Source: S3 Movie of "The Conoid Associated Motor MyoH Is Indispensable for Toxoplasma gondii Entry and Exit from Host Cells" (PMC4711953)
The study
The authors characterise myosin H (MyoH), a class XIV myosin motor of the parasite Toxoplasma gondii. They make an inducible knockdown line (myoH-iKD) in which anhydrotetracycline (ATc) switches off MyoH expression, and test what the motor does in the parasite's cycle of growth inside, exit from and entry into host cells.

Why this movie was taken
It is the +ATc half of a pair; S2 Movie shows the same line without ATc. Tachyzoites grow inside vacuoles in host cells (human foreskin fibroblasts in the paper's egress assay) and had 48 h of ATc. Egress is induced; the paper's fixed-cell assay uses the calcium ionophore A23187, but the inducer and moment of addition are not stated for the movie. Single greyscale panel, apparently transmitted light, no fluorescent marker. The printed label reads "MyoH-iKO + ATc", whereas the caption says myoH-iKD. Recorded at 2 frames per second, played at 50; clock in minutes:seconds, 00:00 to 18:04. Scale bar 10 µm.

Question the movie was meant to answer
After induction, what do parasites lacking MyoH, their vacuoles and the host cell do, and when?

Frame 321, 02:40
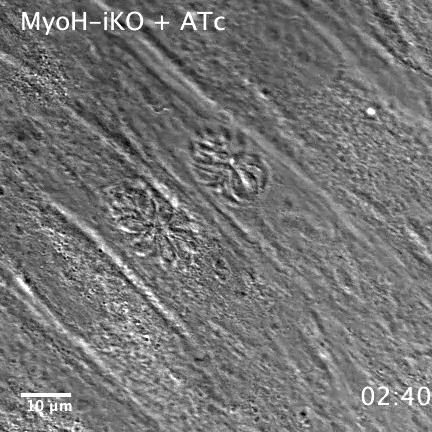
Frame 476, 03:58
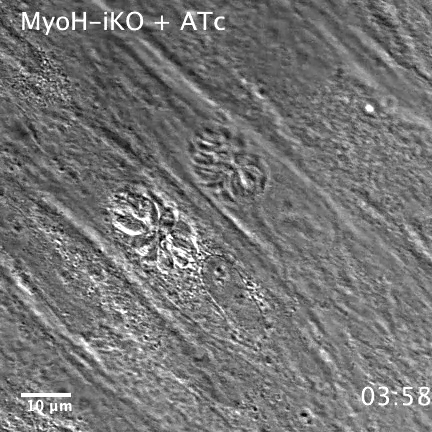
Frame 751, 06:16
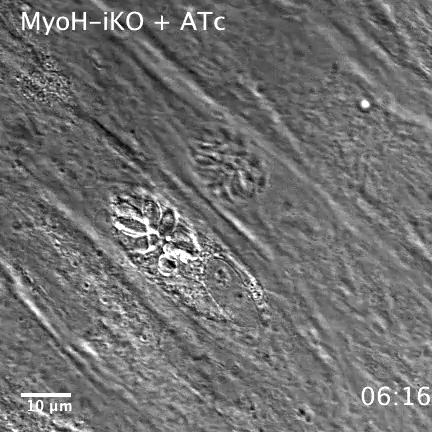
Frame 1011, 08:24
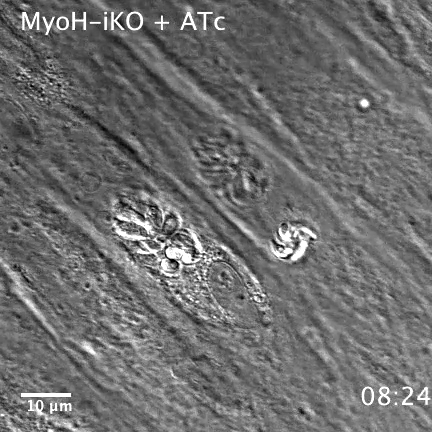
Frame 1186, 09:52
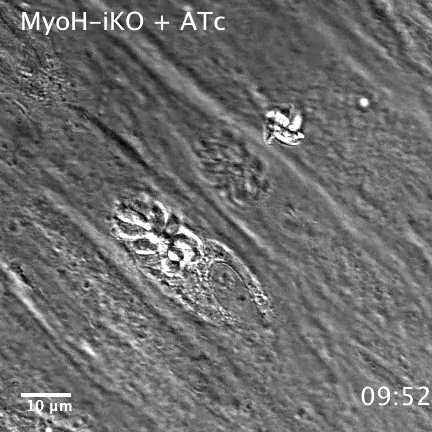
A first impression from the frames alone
Host cell deteriorates around a clone that never leaves. Seen: the host thickens from about 02:26. Its nucleus and parasites gain crisp outlines by 03:36 while the rest of the field softens. Granules and bleb-like bodies persist, yet all tachyzoites remain grouped at 18:04. Established: perforin can permeabilise the vacuole membrane in parasites immobilised with cytochalasin D. Inference: loss of MyoH may leave secretion and membrane damage working while exit fails, so host injury and escape become separable steps. Ionophore toxicity could also damage the host.

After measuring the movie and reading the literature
One host cell changes, but its parasites stay
In the film of Toxoplasma depleted of the motor MyoH, one of two infected host cells abruptly takes on the look of a damaged cell at about two minutes twenty seconds while its parasites stay bunched to the end; no membrane dye was used, and the same separation of host damage from escape was already published for other motility-defective parasites.

What cannot be tested comes first: the film has no permeability dye, no vacuole marker, no perforin mutant and no stated time of induction. Host lysis and its cause are therefore inferred.

What is seen is sound. Toxoplasma leaves its host by breaking membranes with secreted effectors and by gliding out. In this film of MyoH-depleted parasites, one of two infected cells changes at about 02:20. Its cytoplasm turns granular and its nucleus gains a sharp outline and nucleolus within about a minute. Fine-detail power rises threefold over the nucleus and 2.4-2.7 fold over the parasites; none of 300 regions elsewhere exceeds 1.26 fold. The microscope drifts, but drift dims and restores other regions together. The parasites round up and shift slowly, yet the clone is still together at 18:04. The upper infected cell does not clearly respond: its vacuole stays at 0.97 fold, the area over its nucleus rises mildly to 1.25 fold, and its parasites look granular late, when focus also changes.

In the control movie the left host's nucleus sharpens in the same way as its parasites burst out. In the right host the nucleus is visible beforehand and no equally abrupt change is seen during egress. The sign therefore accompanies egress in one of two hosts and is not a dependable marker of it.

The best reading is that the induced parasites permeabilised their host but could not move away. In support, the paper finds microneme secretion and conoid protrusion normal without MyoH, while gliding and egress collapse. The confinement to one infected cell argues against general ionophore poisoning. Against it stand the small count, the unresponsive second cell, and chance death or contraction of one cell, which this film cannot exclude. Damage to the vacuole membrane, as the first reader proposed, is not visible.

The paper cites the movie only for failed egress; Fig 2, Fig 3 and S2 Fig show no measure of host damage.

The principle is known. In 2011 akmt-knockout parasites permeabilised about 90% of vacuoles under ionophore with under 1% dispersing. In 2014 immobilised parasites permeabilised hosts in a PLP1-dependent way. In 2022 host lysis by pcr2 knockouts was filmed with a DNA dye, and akmt knockouts kept their arrangement after host lysis. What is left is one cell suggesting that MyoH loss belongs to the same class, which the paper's own secretion data would predict. I found no paper that says so for MyoH, but I ran few searches. Repeating the assay with a host permeability dye, with and without ATc, would settle it.

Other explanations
1) Direct ionophore toxicity to this fibroblast, about 10-15%. For: ionophores can contract cells and the bath inducer is unstated. Against: the upper infected cell and the uninfected surroundings show no comparable change in the same field; mild 1.25x rise over the upper nucleus noted. 2) Spontaneous or mechanical death or contraction of one infected cell, about 20%. For: 1 of 2 cells. Against: clock time near induced egress in S2 (140 s v about 190-215 s), though neither time zero is known. 3) Thickening or retraction with an intact membrane, about 20% (overlaps 1 and 2): transmitted light cannot separate it from loss of cytosol. 4) Focus or display artefact, about 3%: drift is real but acts on all regions together. 5) Residual MyoH in this one clone, low: undetectable in the population at 48 h, untested per vacuole.

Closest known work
Nearest: PMC3164638 (opened; AKMT 2011). Same: ionophore-treated immotile parasites permeabilise about 90% of vacuoles/hosts yet under 1% disperse, with live video. Differs: gene, and it is quantified with an antibody-access test. PMC9436145 (opened; Pcr2 2022): host lysis shown with impermeant DAPI, host contraction and blebbing; akmt knockouts keep their arrangement after lysis; different genes. PMC4223073 (opened; 2014): cytochalasin D-immobilised parasites, PLP1-dependent permeabilisation; drug rather than MyoH loss. PMC6372287 (opened in passages; 2019): MyoH-iKD and F-actin flux, no host lysis in the passages returned. PMC5435356, PMC13518913, PMC12671742: search entries only, not opened. Left as new: only that the same uncoupling is visible, in one cell, for MyoH depletion.

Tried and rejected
Focus drift as the cause: rejected with control regions, 300 random regions and the 12:44 focus step as a positive control for global change. Tile count (633 of 7229 outside tiles above 1.5x at 4 px sampling) goes against specificity on its face, but small tiles are noisy and include dark and edge pixels; at 60 px none of 300 exceeds 1.26x. The floating clump from 06:24 enters out of focus from the bottom edge, so it did not come from this host. Vacuole area: measurement failed. S2 region onsets are contaminated by moving parasites; two regions I had labelled uninfected in S2 rose to 1.55x by frame 701 and lie beside the right-hand infected group. Repeated with smaller regions: 5 of 6 outer S2 regions stay at 0.83-1.19x, one ('left far') reaches 1.53-1.63x after frame 600, cause not established. Membrane order from onset times: rejected as unreadable.

